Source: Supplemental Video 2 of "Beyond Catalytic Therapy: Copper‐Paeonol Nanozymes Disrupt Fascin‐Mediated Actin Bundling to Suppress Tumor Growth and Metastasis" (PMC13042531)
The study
The authors make small particles (CuPaeNs, about 4 nm) from copper ions and paeonol, a plant phenol, and test what they do to cultured tumour cells and to tumours in mice, including effects on the actin cytoskeleton and cell movement.

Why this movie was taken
It appears to belong to a set of four live recordings of B16 mouse melanoma cells in 96-well plates. Cells were grown for 24 h, given PBS (control), paeonol, CuCl2 or CuPaeNs, then followed for another 24 h on a PerkinElmer Operetta CLS high-content imager. The file does not say which treatment this is; the order in the methods would suggest paeonol, but that is unsure. Single panel: cells are grey to white on black. The coloured outlines and lines appear to be software overlays of detected cells and their tracks (Harmony 4.1), not stains. Imaging mode, frame interval and scale are not given; no clock is printed.

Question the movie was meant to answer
How do the cells in this well move, divide and change in shape and area during the observation period?

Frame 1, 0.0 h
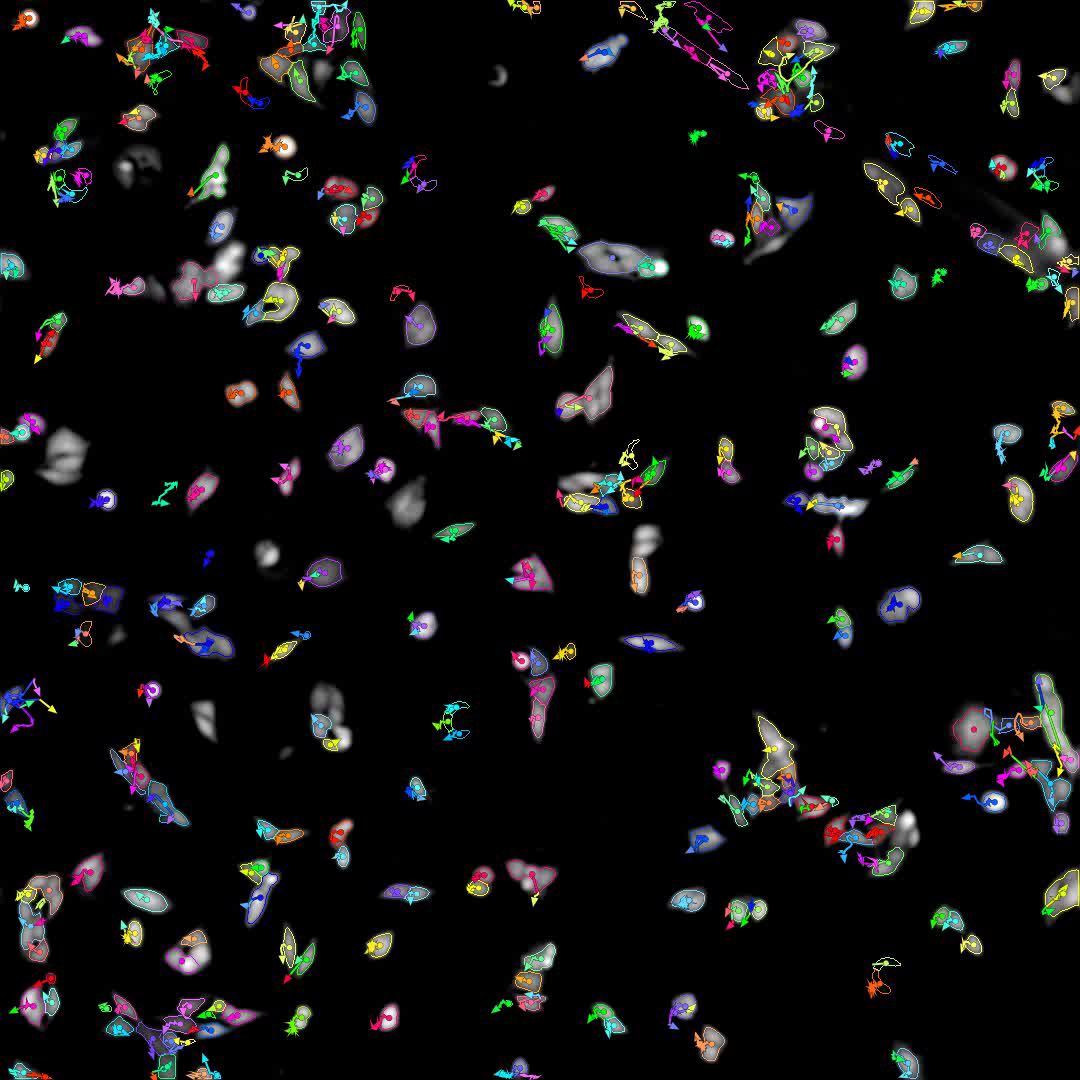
These are B16 mouse melanoma cells, an adherent and motile tumour line, growing on the floor of a well. In such cells, actin polymerisation generally pushes the leading edge forward, integrin adhesions grip the substrate and myosin II pulls up the rear. To divide, a cell usually dismantles most of its adhesions, rounds up under cortical tension, splits and respreads. Shape, spread area and displacement are therefore indirect readouts of the actin cytoskeleton, which the study asks whether CuPaeNs disturb. This well's treatment is unknown (possibly paeonol), so no effect can be assigned to it.

The population is sparse and mixed, with ample room to migrate and divide. Many cells are spread into spindles or polygons, so they are attached and often polarised. Others touch in small, irregular clusters, with no continuous sheet. Scattered compact, round, bright cells could be entering mitosis, weakly attached or dying; if contrast comes from phase, as seems likely, their brightness reflects thickness. One pair of small, rounded cells side by side may be new daughters, but could simply be neighbours. Tracks are already drawn here, so they probably include later positions and cannot yet show past movement.

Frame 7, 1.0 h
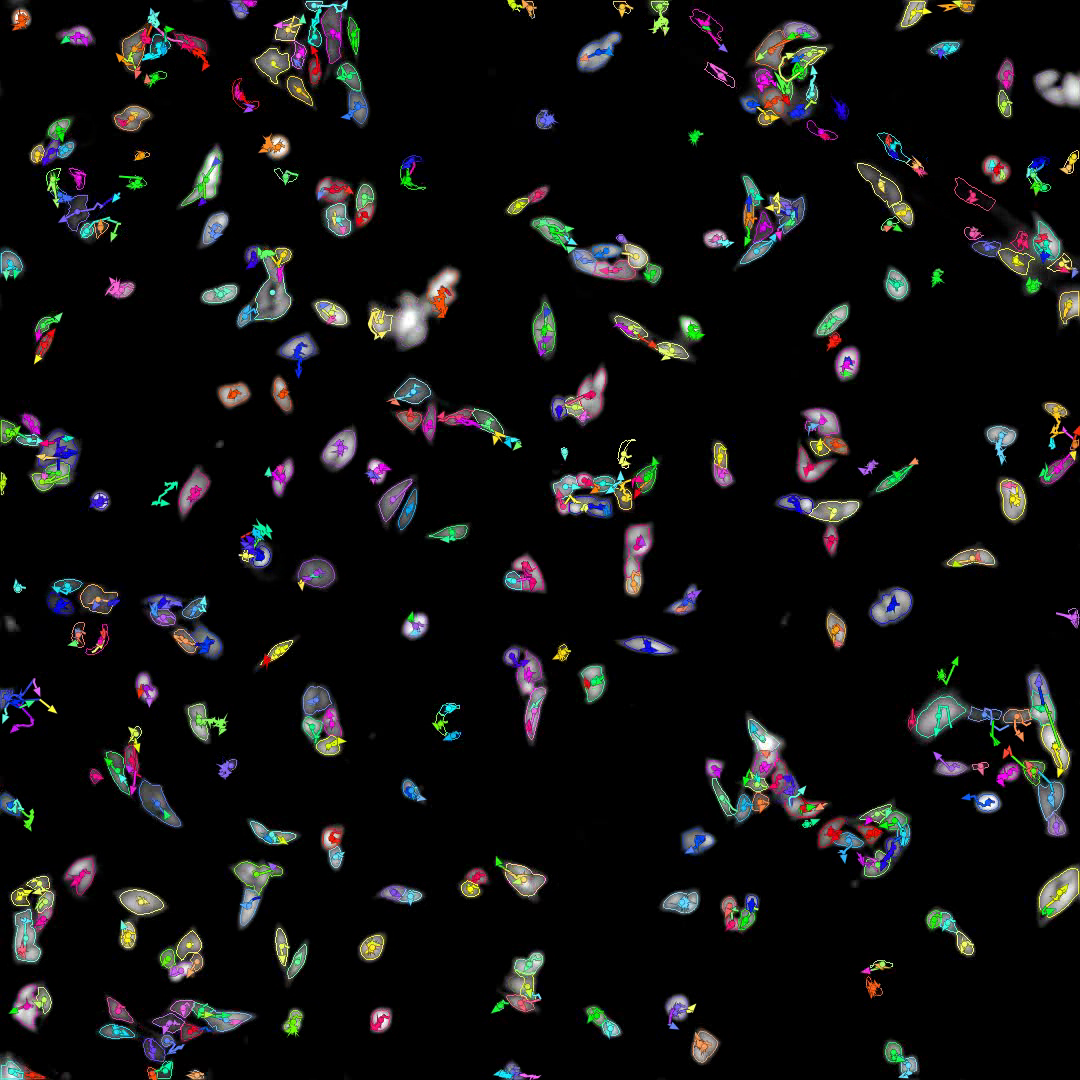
The clearest event of this hour is probably a paired division. The two small round melanoma cells seen side by side each pinch into a dumbbell by 0.3 h, and by 0.7 h four small bodies stand in two pairs, still touching at 1.0 h. Two sister cells cleaving almost together would give this order, though without a DNA marker blebbing is not excluded.

Most other attached cells hold their ground: spindles and polygons keep their long axes, so their adhesions still grip and net crawling is slow. A small common shift of the whole field in the first half hour is not migration.

The fastest mover is a bright, blurred clump that passes several attached cells in about half an hour without disturbing them, then stalls. It is probably a loose aggregate carried by the medium. Another large, blurred round body sways and sharpens at the end of a chain of small bodies that reaches a row of attached spindles, so it is probably loose material tethered to them.

Elsewhere, unmarked bodies gain outlines; this mostly reflects detection rather than new cells.

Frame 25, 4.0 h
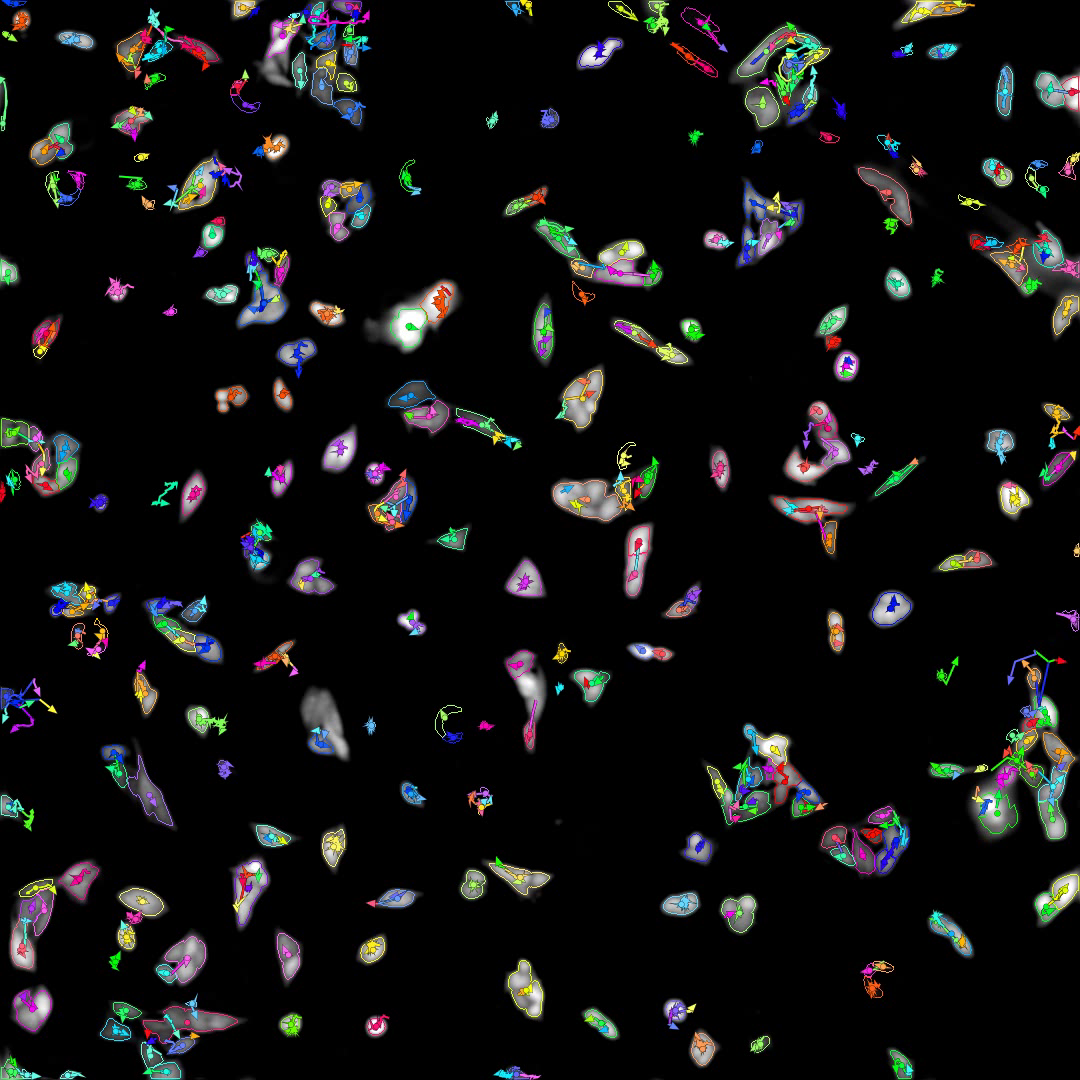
Over these three hours, most isolated melanoma cells change shape more than they travel: spindles away from the clusters stay almost in place, so their adhesions hold while their edges are remodelled. Motion is greater inside clusters, where cells slide along one another; the loose triangular group spreads into arms around a central gap, probably through local protrusion and retraction.

A lone spindle, unchanged until 3.0 h, becomes a compact bright body with a thin trailing process at 3.2 h, a dumbbell at 3.3 h and two adjacent bodies from 3.7 h. Rounding on a retraction fibre followed by cleavage would give this order. It is very quick and passes through an uneven three-lobed shape at 3.5 h, so contraction with blebbing remains possible; cells that round up through lost adhesion also form retraction fibres (PMC10165398). The four bodies of the earlier pair meanwhile draw together into one lobed outline, so daughters that stay in contact can hide a division.

The large tethered body becomes blurred and bright again, then swings onto a nearby cluster. Elsewhere several outlines merge over touching cells, which is segmentation, not fusion, and would inflate measured area.

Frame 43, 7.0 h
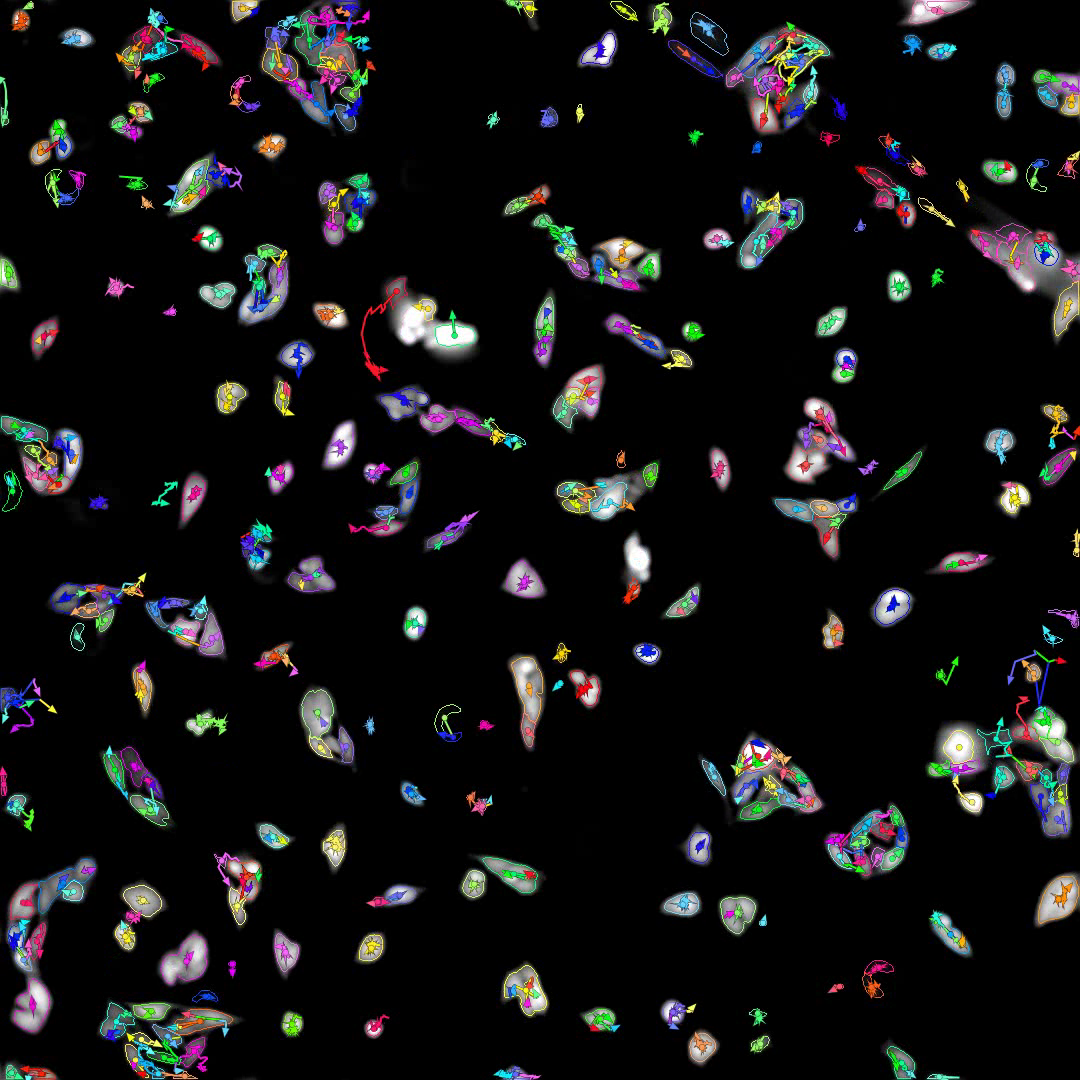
Contraction and regrouping now stand out more than long-distance crawling. A rod-shaped cell or row of cells keeps its length through 6.5 h, then by 7.0 h is a short, very bright body with a small piece at one end. Its adhesions probably let go while cortical actomyosin shortened it; mitotic rounding or the start of death would look the same. The two bodies from the lone spindle rejoin into one outline by about 4.5 h, then shrink gradually to a single small, round, bright body by 7.0 h. Failed cleavage or progressive contraction and loss of grip fits this better than two healthy daughters. Another large, bright body stays rounded throughout, longer than a typical mitosis.

Cells in clusters keep exchanging positions: one group loosens into an arc, another encloses a clearer central gap. A nearby triangular cell elongates into a spindle, consistent with polarised protrusion. Most isolated cells stay in place.

The loose body shifts around its cluster after 5.0 h and ends sharply round, still unspread. The bright central clump rearranges abruptly after 6.5 h, suggesting weak attachment rather than crawling.

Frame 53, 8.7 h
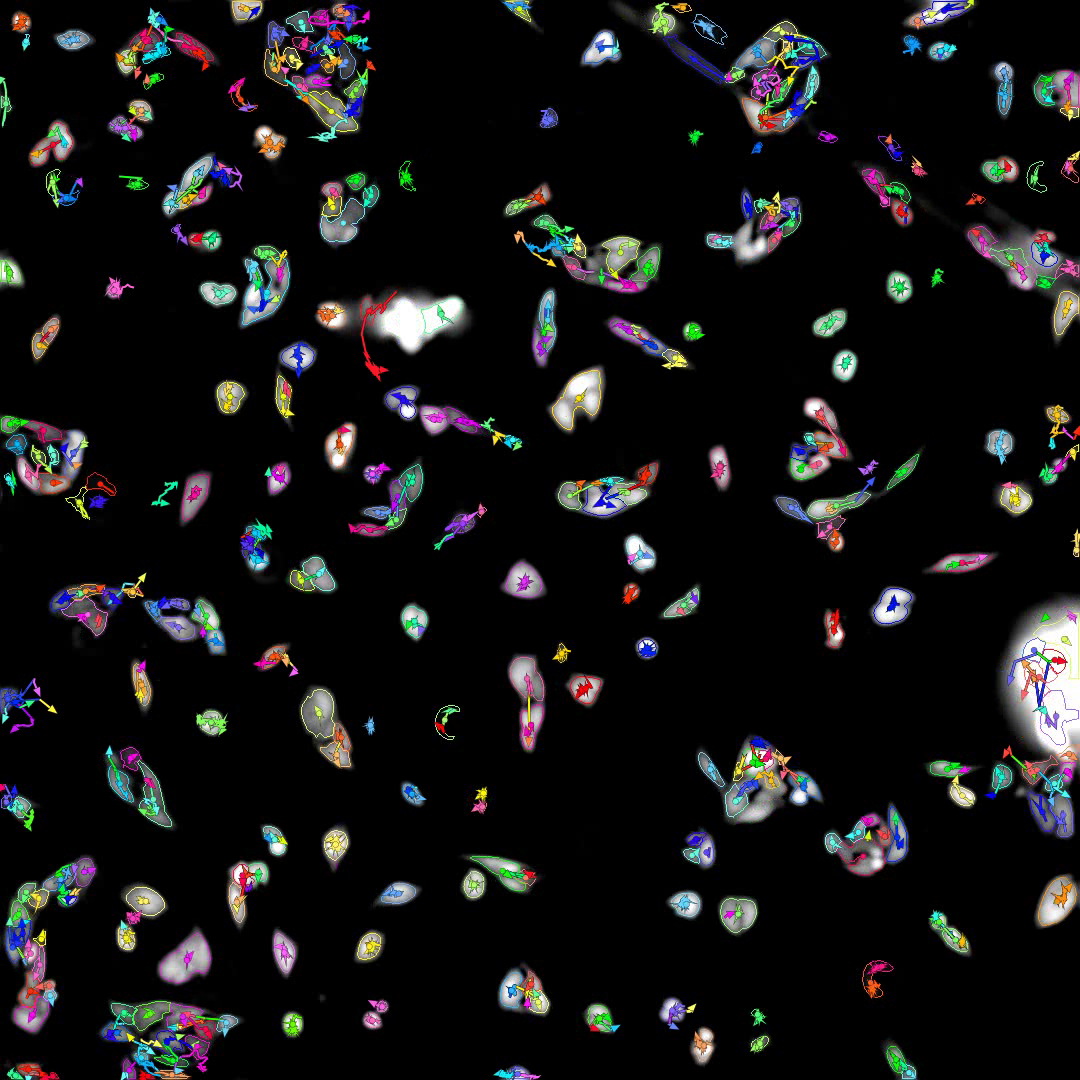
Stepwise division is now the best reading in at least two places. Below the triangular cluster, a compact heart-shaped body is probably two pressed cells: one half turns round and bright at 8.2 h, is two small round bodies at 8.3 h, and by 8.7 h these are dim and angular beside the other, crescent-shaped half. Rounding, cleavage and daughter respreading would explain this, although blebbing is not excluded without a DNA marker. At the edge of the long cluster in the lower left, another cell rounds at 7.7 h, is two bodies at 8.0 h and then lengthens against its neighbours, the same order.

The contracted rod broadens again by 7.3 h and stays put, so it had not detached; its small companion is now separate.

The ring-like cluster opens into a C and the triangular group becomes more irregular, so neighbours keep pulling and sliding, while most isolated cells hold their positions.

The loose body swings out on a thin strand by 7.7 h, then fades back toward its cluster, so it is tethered. A much larger bright mass then appears there between 8.3 and 8.7 h, too abruptly for growth; it is probably a floating aggregate, and the outlines inside it are unlikely to be real cells.

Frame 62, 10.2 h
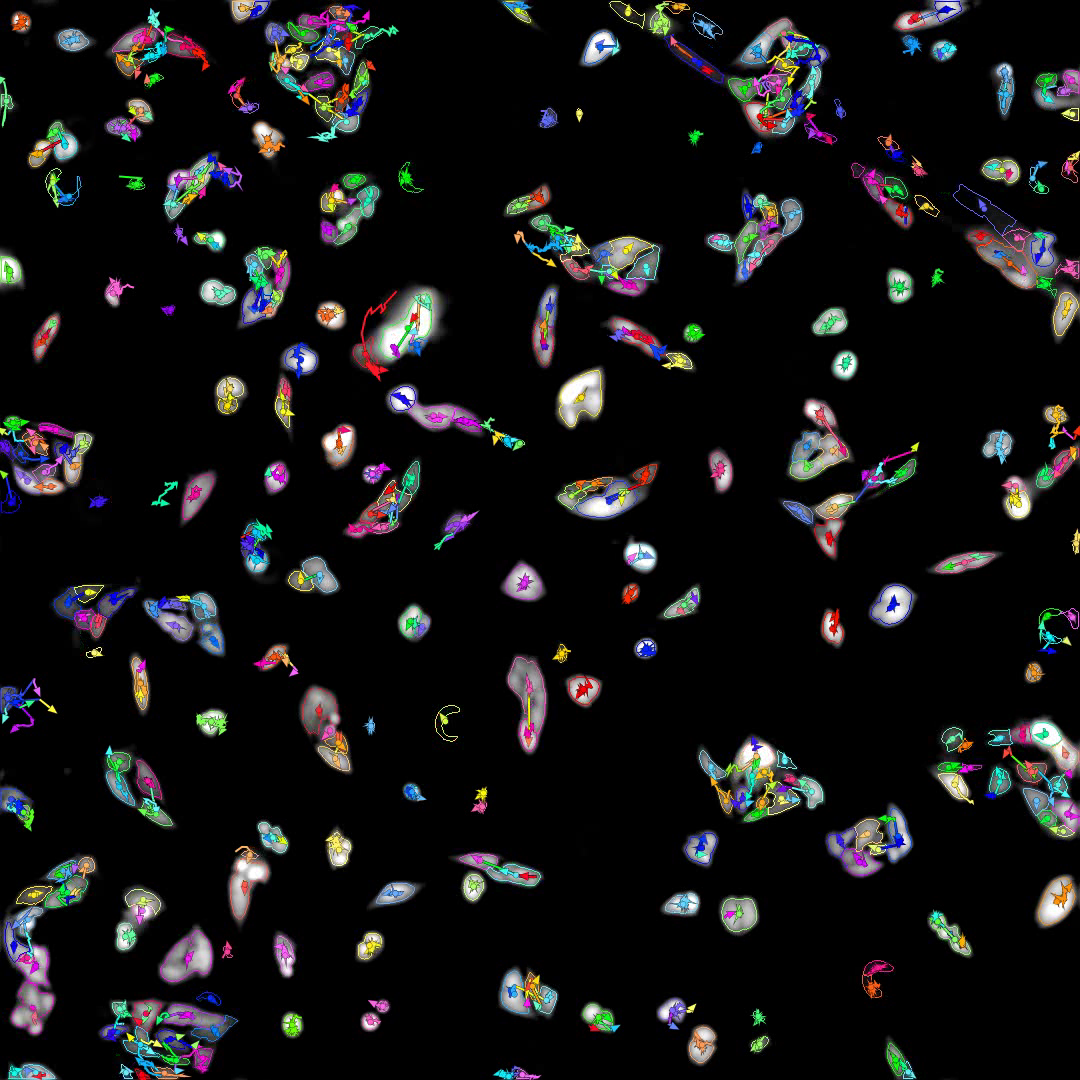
Division in the small body below the triangular cluster probably continues. Its remaining crescent-shaped half rounds up and brightens at 9.0 h and is two bright bodies by 9.2-9.3 h, beside the two dim, angular ones formed earlier. Four touching bodies then draw into one lobed outline by 9.7 h. Two neighbouring cells dividing about an hour apart would give this; the later single outline reflects close contact, not proof that no division occurred.

The triangular cluster extends one arm and the neighbouring C-shaped group breaks up its outline, as expected if neighbours slide while protruding and contracting. Below a chain of spindles, a compact cell broadens into a tapered triangle by 9.3 h and keeps that shape, so it has probably re-formed adhesions. An isolated irregular cell does the opposite, becoming round and bright, which could be mitotic entry or loss of grip. Most isolated cells keep their places.

The huge bright mass is gone by 9.0 h, leaving a smaller bright body joined to the edge cluster and small bodies nearby. So brief a visit supports a floating aggregate. The bright central clump also pivots and sharpens, again without clear crawling.

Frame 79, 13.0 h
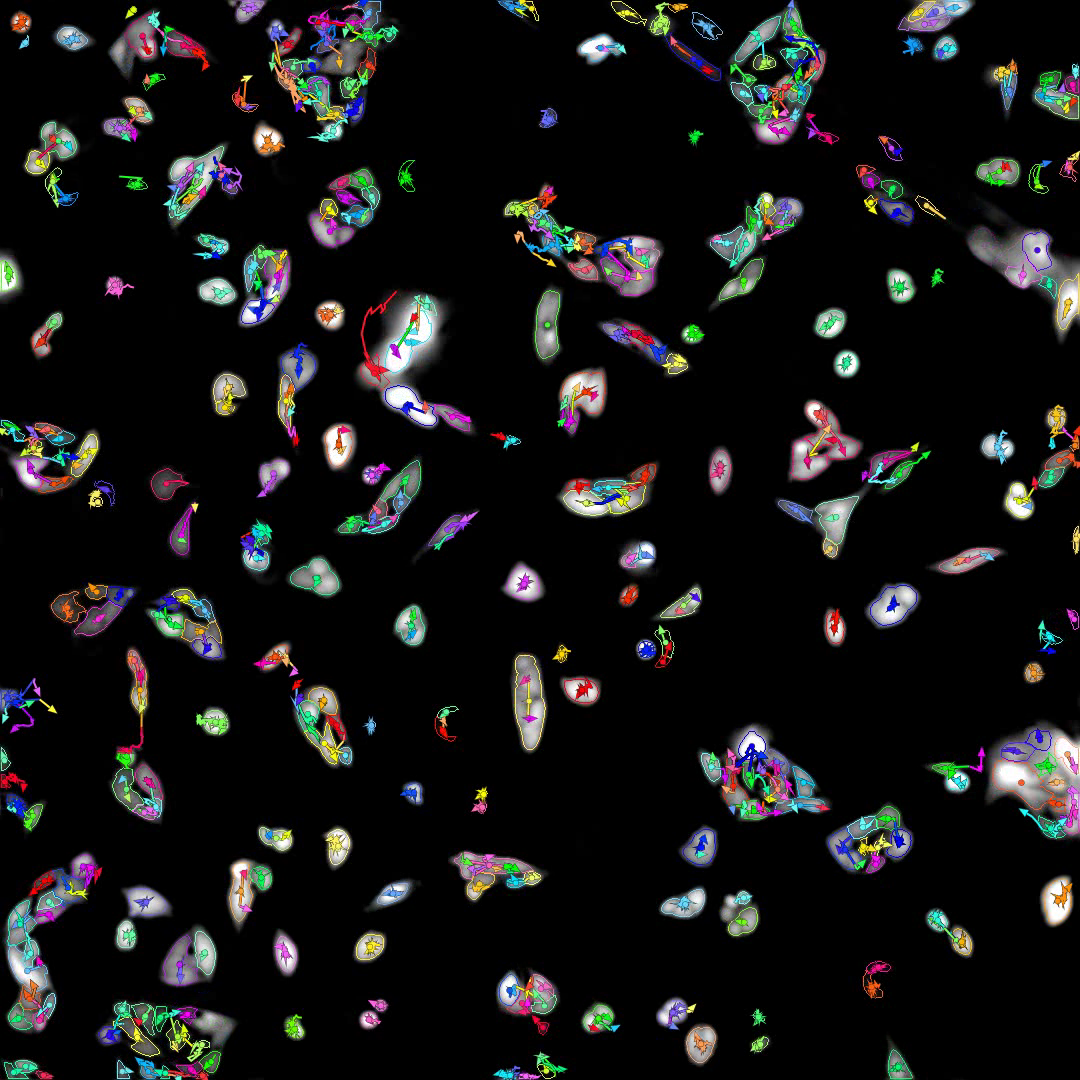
Splitting of cell bodies is again the main event, with little sustained crawling. A lone spindle keeps its shape until 11.2 h, contracts to a bright knob at one end at 11.3 h, is two touching bodies at 11.5 h and two separate ones from 11.7-11.8 h; by 13.0 h one is broad and faint, the other tapered. Division followed by respreading would fit, although only one end, not the whole cell, became bright first. In the small group below the ring-like cluster, which had formed one smooth outline, three or four bodies stand apart around a gap by 12.2 h, and one of them is round and bright at 12.8 h. This looks like touching cells loosening while one rounds up, possibly to divide.

The heart-shaped bright body, compact at 10.2 h, becomes arched and extends a tail, so it is probably still able to protrude and adhere. Near the bright central clump, a round cell lengthens against a neighbouring spindle.

A blurred mass swells over the cluster at the field's edge from 10.7 h, forms a round lobe at 12.0 h, then recedes. That back-and-forth again suggests loose, unattached material rather than growth.

